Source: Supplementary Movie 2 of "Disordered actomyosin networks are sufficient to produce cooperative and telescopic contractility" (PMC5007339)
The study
The authors build a cell-free, two-dimensional model of the cell cortex from purified proteins and use light to choose where and when myosin is active in a disordered actin network. There are no cells in the images.

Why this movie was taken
It compares activation areas of different size. Phalloidin-stabilised F-actin labelled with Alexa-568 (grey-white) is crowded onto a lipid bilayer with methylcellulose. Non-muscle myosin II, not shown here, is added with blebbistatin, which inhibits it; no actin crosslinking protein is stated for this movie. Pulses of 405 nm light inactivate blebbistatin within a region, freeing myosin there. Three separate experiments are side by side: small (left), medium (middle) and large (right) areas. Red arrows are flow vectors measured from the actin images, drawn at the border between active and inhibited myosin; their lengths are normalised across the experiments, so they can be compared between panels. Spinning-disk imaging, stated as one image every 10 s; the printed clock runs 00:00 to 03:30, apparently min:s. Scale bar 10 µm.

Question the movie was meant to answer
How do the actin network and its flow at the border behave after activation, and does this depend on the size of the activated area?

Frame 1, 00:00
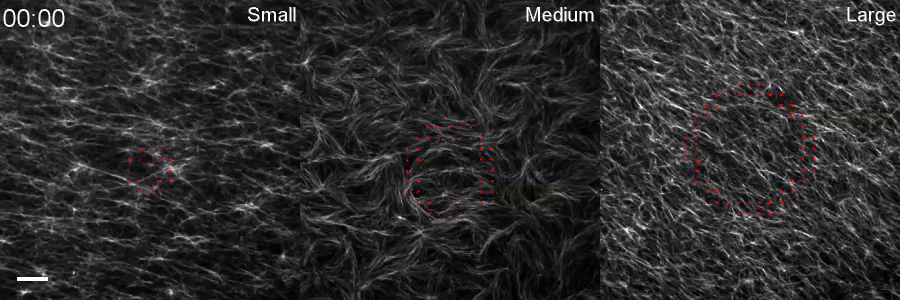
This is a stripped-down cell cortex: stabilised actin filaments pressed by methylcellulose into a thin sheet on a lipid bilayer, with non-muscle myosin II as the motor. Phalloidin suppresses filament turnover, so changes in the sheet should come mainly from transport, bending or breakage rather than polymerisation. Myosin II assembles into bipolar filaments that slide actin using ATP. Blebbistatin holds its heads in a weakly binding state, and 405 nm light destroys that inhibition locally. In other reconstituted cortices, filaments compressed by myosin buckle and, at low ATP, break [PMC3545444], which biases disordered sliding toward contraction. With no stated crosslinker, force must probably spread through filament overlap, entanglement and myosin itself. The test is whether a larger active area, holding more motors, pulls harder on the surrounding inhibited network.

For now all three sheets appear mechanically quiet: the flow vectors are little more than dots, and none has a central aggregate. The starting architectures differ, though. Actin is sparse and roughly aligned around the small area, which already has an actin-poor patch and, at its right border, a bright node where strands meet. The medium experiment has curved, swirling bundles. The large one has a denser, obliquely aligned mesh with a sparse strip left of its centre. Size is therefore not the only variable, and local filament order and pre-existing weak places could also shape the response.

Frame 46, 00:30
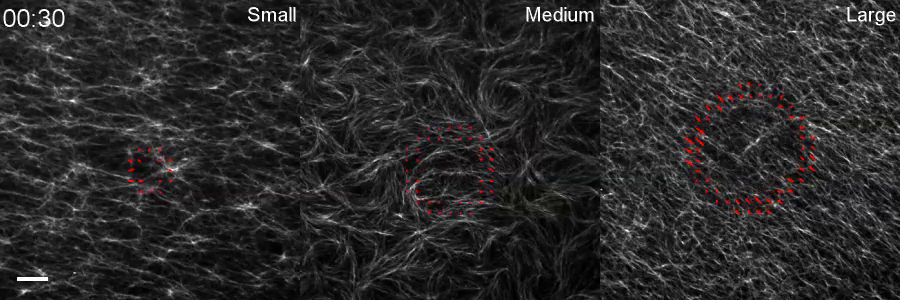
Freed myosin has probably begun contracting the large network, while the two smaller areas barely respond. In the large area, the oblique filaments that spanned the active region lose their continuity, and actin gathers into a short central bundle, faint at 00:10 and distinct by 00:20. The bundle lies roughly across the original filament direction, while many border vectors lie along it. Actin at the border already creeps inward, by about 0.3 µm every 10 s, so sliding probably gathers it mainly along the filament axis.

Border flow is uneven: it strengthens at the lower edge by 00:20, then weakens there as the left and upper-left edges pick up by 00:30. Tension may be spreading through some filament paths before others, with local slippage or breakage. The small and medium borders creep inward at less than half that speed and form no new aggregate. This early ranking fits more motors and contractile units adding up in a larger area, but the large sheet's denser, aligned actin could also contribute.

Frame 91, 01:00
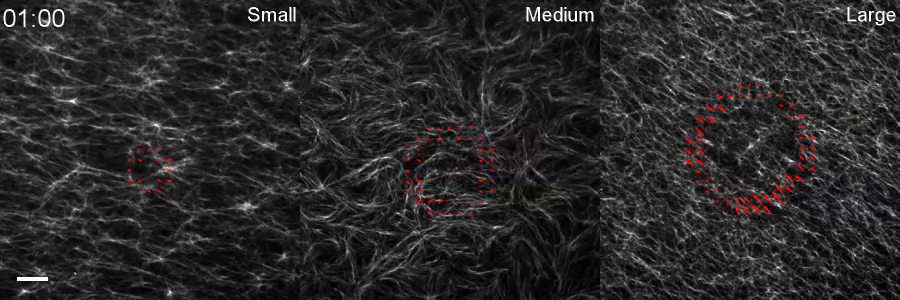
The large network now pulls its inhibited surroundings harder, and the pull follows filament alignment. Border vectors lengthen from about 00:40, most sharply at the lower and lower-right edge by 01:00. The left and upper-left edges also flow strongly, while the upper-right and lower-left flanks stay weak. Since the strong edges lie near the two ends of the filament axis, and their vectors run roughly along it, aligned actin probably carries tension outward better than it transmits pull sideways. The lower edge's earlier weakening was therefore only a pause.

The central bundle persists and becomes slightly more compact around a bright node, without obvious rapid growth. Border flow can thus rise after the core has condensed, probably as more myosin engages or slack filaments tighten.

The medium area has begun to pull too: its border flow steps up around 00:40, first at the left and lower left, and is then sustained. By 01:00 it eases on the left but continues along the lower left, while its curved bundles still largely cross the area. The small area remains nearly quiet. The size ranking holds, but alignment still confounds it.

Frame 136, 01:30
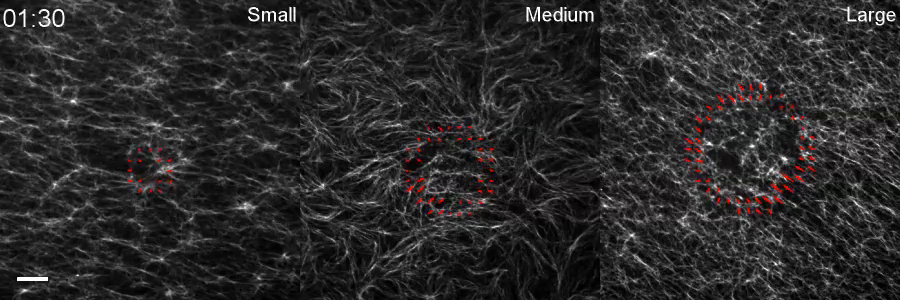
The large active network stops behaving as one central bundle and condenses into several linked foci, as expected if freed myosin gathers actin at many sites rather than one. By 01:20, bright nodes joined by thin strands have appeared in the centre and lower right. The clearest gap, at the lower left, deepens within a strip that was already sparse before contraction, so sliding and local rupture probably widen an existing weak place. The sheet far from the active area keeps its overall brightness, so the foci and gap reflect redistribution of actin.

Border pull spreads more evenly: the lower-edge vectors shorten and many turn more radial, while the top edge strengthens. Alignment therefore biased the early flow but does not fix it, perhaps because load paths rearrange. A node and gap also form outside the upper-left border, suggesting transmitted tension or some uninhibited myosin there.

The medium area's arched bundles start to give way. The gap at its upper left widens as the left ends of the arches draw into the area, and lower-left flow grows through 01:30, while the right border peaks at 01:10–01:20 and then eases. Contraction there has begun, later than in the large area. The small area stays nearly quiet.

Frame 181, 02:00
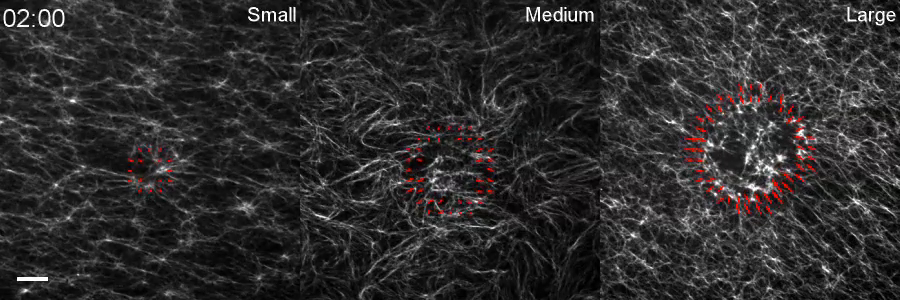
The large network now pulls on its surroundings from nearly all sides, and actin piles up just inside the border. The lower-edge vectors lengthen again by 01:40, and the previously weak upper-right flank follows at 01:50–02:00, leaving a mostly radial pattern that cuts across the original filament alignment. Transmission has therefore become less dependent on filament orientation, probably as slack paths tighten and filaments reorient.

Dense actin builds along the lower rim, then at the left and right edges. This supports inward transport of inhibited network, which probably slows and compacts where it meets active myosin. Outside the lower-right edge the mesh opens into straighter, separated strands, as expected if it is stretched and drained. Inside, the foci brighten, especially toward the lower right, but gaps persist and no single aggregate forms, so local rupture probably limits collapse.

The medium area now condenses as well: a mesh with small bright nodes gathers in its lower centre by 02:00 as its upper left empties, with modest flow at both sides. In the small area, the actin near its right border draws slightly inward and brightens, and the first strands outside turn radial, but border flow stays weak.

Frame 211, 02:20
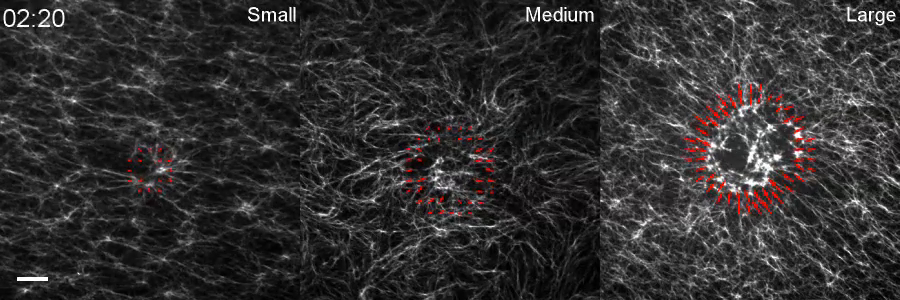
The large network is now contracting as a connected whole: its dense rim moves inward from the top, left and bottom, by very roughly 1–2 µm in 20 s. Border vectors lengthen along the upper left by 02:20 and stay long below, while the upper-right flank remains weaker. Outside the left and upper-left edges, filaments straighten toward the active area, so inhibited actin is probably being pulled taut and aligned by the flow. This reorientation could improve force transmission, a plausible feedback.

Within the area, the central bundle thickens and links more closely to the lower-right foci. The actin-free gap on its left persists, so contraction proceeds around ruptures without yet closing them.

The medium area's nodes strengthen into foci in its lower centre, with modest flow at both sides. In the small area, the node near its right edge, present from the start beside an actin-poor patch, becomes tighter and brighter just inside the border. This suggests that weak local contraction has remodelled an existing junction rather than built a new one. Its short vectors show that this pulls little on the surroundings.

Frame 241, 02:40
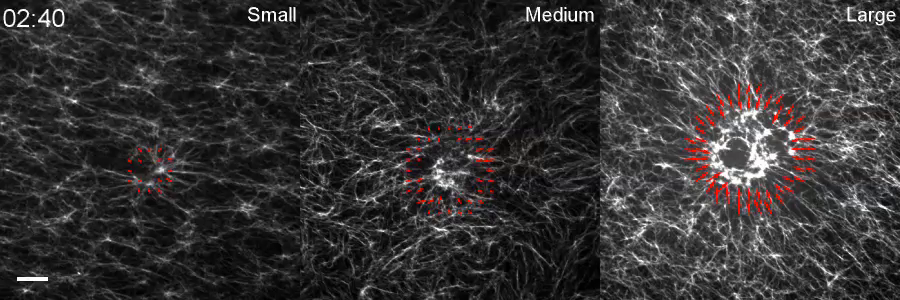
The large network now contracts from every side, including the right edge, where the rim had lagged. There, vectors lengthen by 02:30 and bright nodes move inward, while the top and lower rims also advance, each by very roughly 2 µm in 20 s. The upper-right flank pulls harder by 02:40, but the lower-right vectors shorten, perhaps because few strands still carry load across that thinned region.

The condensed rim has pulled away from the marked border, and fine radial strands span the depleted zone. They probably transmit tension to the inhibited mesh, so border flow now reports actin being drawn from outside.

Inside, the foci fuse with the central bundle and lower rim. The left gap shrinks slightly and becomes rounder, so contraction is beginning to close this rupture. The sheet looks brighter overall, so shape is the safer evidence.

The medium area's foci consolidate into a lower-central cluster, but its border flow stays modest. The small area's node persists with little surrounding flow.

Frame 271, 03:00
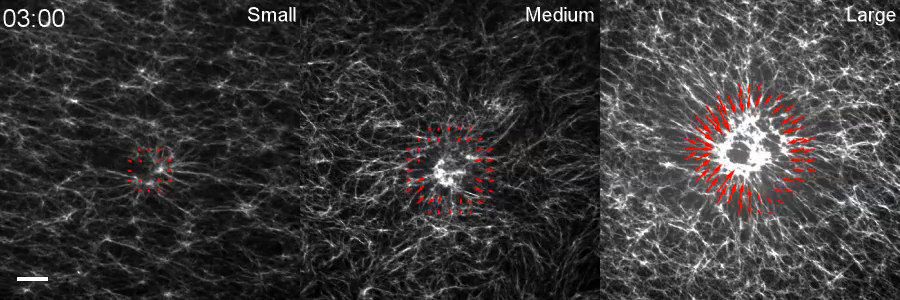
The large network now compacts toward a single mass, but its grip on the surroundings becomes lopsided. The rim draws further inward and merges with the internal foci. The left gap loses roughly half its area over 20 s, at a similar pace in both intervals, and the core shortens by about a tenth in linear size every 10 s, so continued contraction is closing this rupture; saturated signal makes the fused mass look more solid than it may be.

The lower and lower-right border still flows strongly at 02:50, but many lower-right vectors fall almost to dots by 03:00, while those at the upper left and lower left lengthen. Few strands bridge the thinned lower-right zone, so load paths there have probably slipped or broken, at least for now, leaving the outer mesh less coupled to the contracting core. Gaps flanked by curved strands also open in the inhibited mesh beyond the lower-left edge, suggesting that the pull is tearing or rearranging the network there.

The medium area's cluster becomes denser while its border flow holds roughly steady. The small area's node brightens slowly and more outside strands point toward it, but its flow stays weak, so the size ranking persists.

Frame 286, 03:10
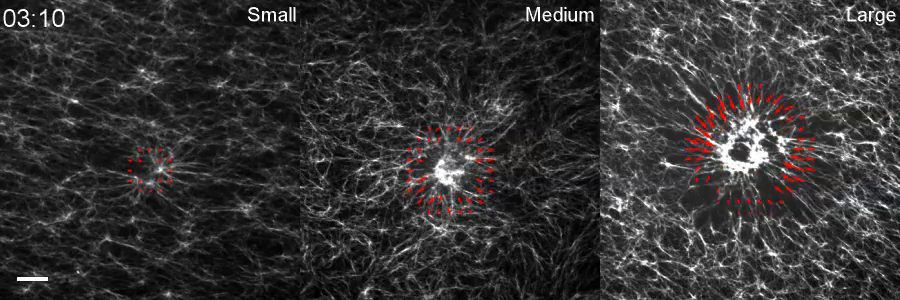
The large network is now tearing away from its surroundings along the lower and lower-left border, where the pull collapses within 10 s. Vectors that were among the longest at 03:00 shrink to short stubs, and a broad actin-poor zone now lies between the core and the inhibited mesh, crossed by few thin strands. Without a stated crosslinker, filament overlaps probably slip apart or strands break under load. The whole sheet also dims, so the missing strands are better evidence than darkness, and short vectors partly reflect having little actin left to track.

Lower-right flow partly recovers, probably because surviving strands took up load. Upper-left flow persists but weakens. The core, however, keeps shrinking, by about a tenth in linear size over the same 10 s. Active myosin therefore still contracts it, and lost transmission, rather than failing contraction, probably explains the drop at the border.

The medium area's cluster becomes denser, its strands turn more radial, and its border flow edges up, mainly on the left. The small area's node keeps brightening, with little border flow. The size ranking therefore narrows locally as the large network ruptures.

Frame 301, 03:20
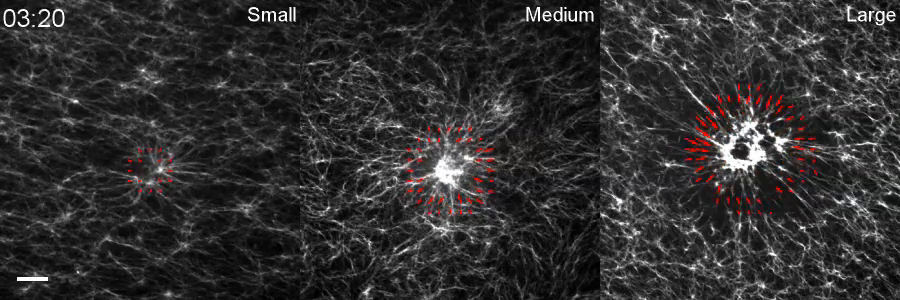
The large network is now separating from its surroundings around most of its border. The actin-poor zone, until now widest below, spreads over the top and right, where fewer radial strands cross it. The right and lower-right vectors shorten sharply, so the strands carrying flow there have probably gone slack, slipped or broken. Pull persists on the left, where taut strands still reach the core, and one long, straight strand at the upper left probably carries much of the remaining load.

Lower-left vectors partly recover, so some links remain there. Loose strands in that gap give way to a small clump near the core, suggesting that detached actin is still being reeled in; such flow need not mean tension on the outer mesh. The core and its rounded hole go on shrinking, by about another tenth in linear size in 10 s. Compaction has therefore not stalled: freed myosin still gathers the actin it holds while pulling on less of its surroundings.

The medium cluster becomes denser, with more radial strands and sustained border flow. Its connections hold, perhaps because gentler pulling ruptures fewer of them. The small area's flow stays weak, although strands outside it are now clearly drawn toward its node.

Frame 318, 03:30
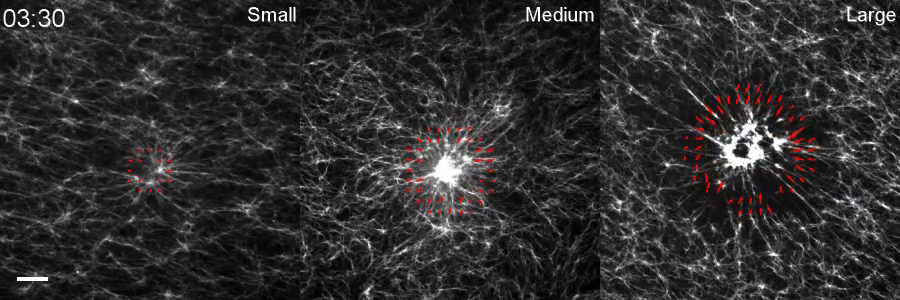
The large network is losing its grip on the left, the side that still held at 03:20, while flow resumes on the right. Left-hand vectors shorten sharply, and toward the lower left many swing almost parallel to the border, so actin there is no longer moving coherently toward the core; recoil, sideways slip or poor tracking in the depleted gap could explain this. Right-hand vectors lengthen again along surviving radial strands, so some connections there had slackened rather than parted. Load probably shifts among a shrinking set of strands: the long upper-left one now fades short of the core, while a neighbouring straight strand still joins it.

The core still compacts, losing about another tenth of its linear size, so border pull and core contraction have become partly uncoupled. The medium aggregate grows denser, shrinking more slowly, but its lower-right flow weakens while its strands remain attached. The small area's border flow stays weak, yet its original node is now a compact focus with strands radiating from it.

Across the movie, larger areas contract and pull harder, but the strongest contraction also thins its connections. Differing initial architectures and one experiment per size limit attribution to size alone.

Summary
In this purified cortex, 405 nm light relieves blebbistatin inhibition, so myosin II can probably slide actin filaments, gathering them and pulling on the inhibited network outside. Phalloidin suppresses turnover, so the changes should mainly reflect transport, bending and breakage. The large network formed a central bundle by 00:20. Its border flow grew unevenly, initially along the filament alignment, then became mostly radial by 02:00. Several foci formed around gaps, the clearest of which deepened in a strip that was sparse from the start, and merged with an inward-moving rim between about 02:20 and 03:00. From 03:00 its connections to the surroundings thinned, and flow collapsed, recovered and shifted between sectors, yet the core kept shrinking by about a tenth in linear size every 10 s to the end. The medium network responded later: flow stepped up around 00:40, its arched bundles gave way by 01:20, and nodes gathered by 02:00 into a dense aggregate by 03:10–03:30, with radial strands still attached. The small area slowly tightened a node that was already present at its border and turned nearby strands radial after about 02:00, with weak flow throughout.

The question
The movie answers this partly. After activation, actin condenses inside the area and border actin flows mostly inward. The response ranks with size: over 02:00–02:30, actin at the border moved inward at about 0.9 µm per 10 s around the large area, 0.25 around the medium and 0.13 around the small. Core compaction followed the same order. The medium border, about twice as far out as the small one, moved about twice as fast, as expected if contractile units add up in series; the large one exceeded that proportion. After 03:00 the ranking held on average but blurred locally, because the large network lost connections while the medium kept flowing. One experiment per size, with different starting density, filament order and weak places, cannot isolate size. Myosin is not shown and tension is not measured, so more active motors pulling together remains a plausible explanation rather than a demonstrated one.

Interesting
First, contraction and transmission come apart: between 03:00 and 03:30 the large core keeps compacting while it becomes ringed by an actin-poor zone and border flow falls and fluctuates. Overlaps may slip or filaments break under load. I am fairly confident of the uncoupling, less of the mechanism. In the study's Supplementary Movie 1, inward flow continues along radial strands for minutes across a similar depleted zone, so depletion alone need not end the pull. Titrating a crosslinker and tracking sparsely labelled filaments would test it.

Second, flow in the large network starts along the filament alignment and becomes radial as outside strands straighten; strands around the medium and small areas also turn radial, but later. Pulling may therefore build its own force-transmitting paths. I am moderately confident. Activating the same size in aligned and isotropic sheets, measuring local order against flow, then cutting radial strands would test this.

Third, the small area condenses at a junction that existed beforehand, and the large area's main gap opens in a strip that was already sparse. Initial architecture may thus decide where actin gathers and where it parts, while size sets how strongly. This is tentative. Imaging labelled myosin while activating graded sizes, in random order, on matched sheets would test it.

